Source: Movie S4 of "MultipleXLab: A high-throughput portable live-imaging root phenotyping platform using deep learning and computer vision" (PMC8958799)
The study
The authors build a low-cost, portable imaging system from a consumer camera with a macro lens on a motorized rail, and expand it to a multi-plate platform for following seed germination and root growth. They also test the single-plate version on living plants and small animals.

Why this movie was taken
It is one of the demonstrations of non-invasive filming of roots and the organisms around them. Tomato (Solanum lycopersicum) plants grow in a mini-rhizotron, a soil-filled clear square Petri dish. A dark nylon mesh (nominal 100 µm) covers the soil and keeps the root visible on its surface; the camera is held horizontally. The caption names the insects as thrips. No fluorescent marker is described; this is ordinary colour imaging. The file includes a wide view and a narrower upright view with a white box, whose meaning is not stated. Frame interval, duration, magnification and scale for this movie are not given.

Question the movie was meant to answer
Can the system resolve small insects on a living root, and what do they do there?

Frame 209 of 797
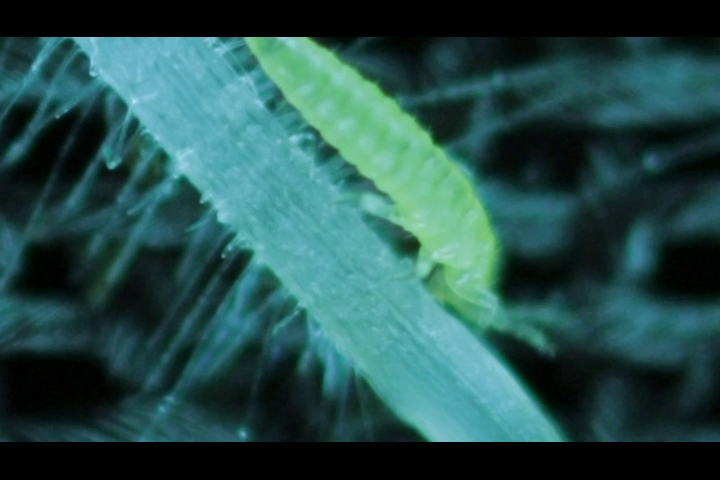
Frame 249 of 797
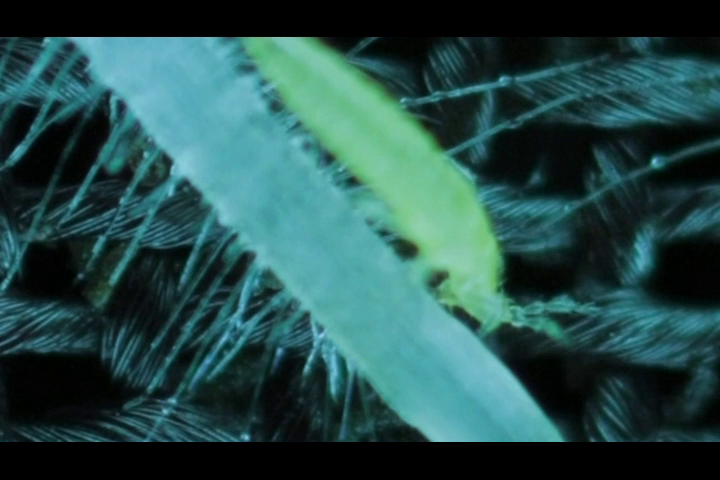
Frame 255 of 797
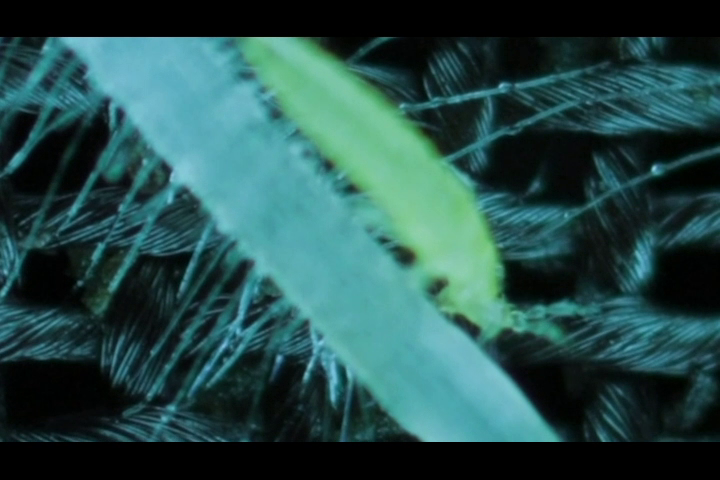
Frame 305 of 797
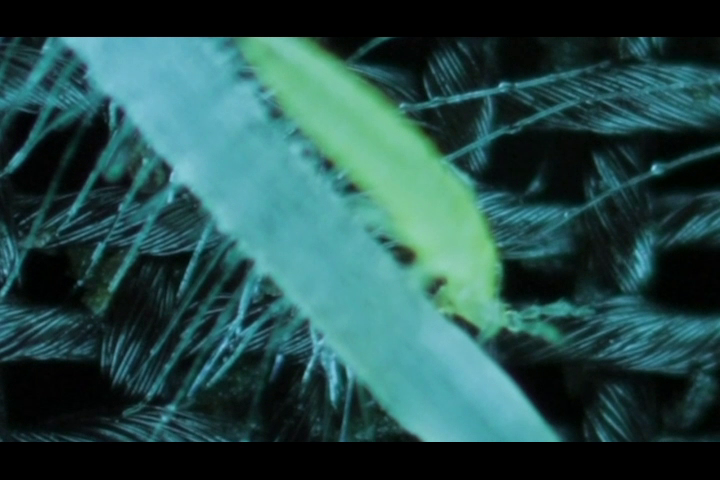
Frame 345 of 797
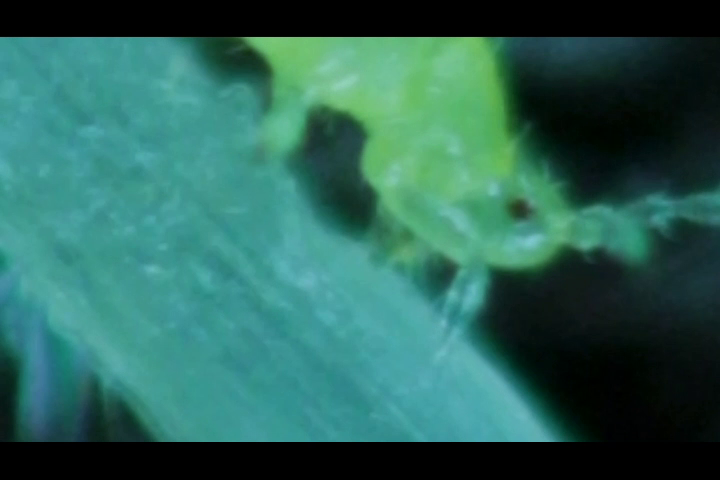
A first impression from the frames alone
Probable mouthpart work is directed at young tissue near the root apex. The upright view (775) places the larva's head about a third of a body length from an intact hairless tip, although long hairy root is available. Young root cells generally have thin, extensible walls. Even light piercing here could affect elongation more than the same injury on mature root. Preference is inferred from very few insects, and it assumes the close views show the same site.

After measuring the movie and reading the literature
Thrips larva holds its mouth near root tip
In one filmed case, a young thrips holds its mouthparts against, then just off, smooth young tomato root roughly one and a half to two root-widths behind the tip, but the film cannot show that it feeds or prefers this spot, and thrips also sit on older hairy root in the same file.

The tests that would show preference could not be run. The tip is in view in only 1 of 5 larva set-ups, in a frozen photograph, so neither choice of site nor tip growth can be measured. The one contrast in the file goes against a tip-specific behaviour: 2 of 5 set-ups show a larva on long-haired root, and in one of them the head moves while the root stays fixed.

The place itself is real for one sequence. Frames 359-565 pan along one root with a larva beside it, and the stitched tiles run continuously from the hair zone to bare tissue under the larva's head. Five hand-picked hairs and bright patches match the end photograph within 3 pixels, each is predicted within about 5 pixels when left out, and the next best pairing misses by 12. The mouthcone then lies 51 pixels (44-57) from the tip. A cruder whole-image fit gives about 43. So the mouth is about 1.6-1.9 root widths, or 0.4-0.5 body lengths, from the tip, on hairless surface. Frames 195-357 could not be tied to the same moment or animal.

The behaviour resembles probing. In 435-565 the root is fixed within a pixel, the head swings about 23 pixels and the mouthcone moves about 10, touching the root outline in projection. The cone is not perfectly still: the thorax moves as far, and a cursor crosses the tracked patch. Head rocking over a planted cone is what thrips probing should look like, by established knowledge. No stylet, emptied cell or scar is resolved. In 569-773 the cone lifts slightly and then stays almost still, which also allows rest or drinking.

Chance, a clearer camera view of bare tissue, or hairs blocking a short mouthcone could each explain the position. Thin young walls and reduced elongation are the first reader's inference and are untested here.

The paper says insects feed off the tomato root surface and captions the movie so, giving no position in the passages read. Figures 2 and 4 show thrips on a shoot and clean root tips. Four other movies showed no thrips on roots in the frames sampled. Two papers opened describe late larvae entering soil to pupate, one calling soil stages non-feeding. Ten searches found no near-tip thrips feeding, in a limited index.

Verdict: one well-located case of likely root probing near the tip. That it is directed there remains speculation.

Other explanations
1. Chance or observer selection. For: 2 of 5 larva set-ups are on long-haired root, one with head movement; hairs hide mouthparts, so close-ups favour bare tissue. Against: nothing measured. About 0.6 as the account of the position; compatible with feeding.
2. Access, not tissue quality: hairs keep the short mouthcone off mature epidermis. For: in 29-47 the larva stands over the hairs, off the root. Against: in 49-73 the head is on the root inside the hair zone. About 0.4; overlaps with 1.
3. Exploring, drinking surface liquid or mucilage, or resting. For: cone lifted and nearly still late in 569-773. Against: rocking head over a less mobile cone in 435-565. About 0.35.
4. A late second-instar larva looking for a pupation site: soil is the usual site in F. occidentalis. Species and instar here unknown. About 0.2 as reason for being on the root; does not exclude probing.
5. Close-up from another site: excluded for 359-565 by registration; open for 195-357; 569-773 is judged continuous only by the same posture.

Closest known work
Nearest: PMC8958799 (opened, passages): same movie; already reports feeding on the root surface. What is left is only the measured position near the tip and the head rocking in one sequence.
PMC3925295 (opened, passages): F. occidentalis second instars settle and feed on bean leaf discs and leave plants for soil, with >90% cited as pupating there; no roots.
PMC6410292 (opened, passages): late second instars to pupae are soil-dwelling and soil stages are called non-feeding; contrasts with root feeding, though the species here is unknown.
PMC8504966, PMC9226102 (not opened, search lines only): root herbivore choice in cockchafer and cabbage root fly; not thrips.
Ten searches found no title or opening describing thrips feeding at a root tip. Titles and abstracts of open papers only, so absence is weak evidence.

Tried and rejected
Tests the claim needs that could not be run: resting and nodding positions of many larvae against distance from the tip (tip in view in 1 of 5 set-ups); nodding rate in bare versus hairy zones (short, cut clips, different magnification, unknown frame interval); tip growth with and without larvae (tip shown only in a frozen still); stylet entry or damage (not resolved). The one contrast available, head movement on hairy root in 49-73, came out against a site-specific behaviour.
Rejected analyses: the first landmark chain mis-registered 359 to 397, put the mouth 96 px from the tip with 15.7 px held-out error, and was replaced after full-overlap stitching. Whole-image registration is dominated by larva colour and places one curled hair visibly off, so it serves only as the lower distance value. Mouth tracking in 569-773 saturated and fell to r=0.53.

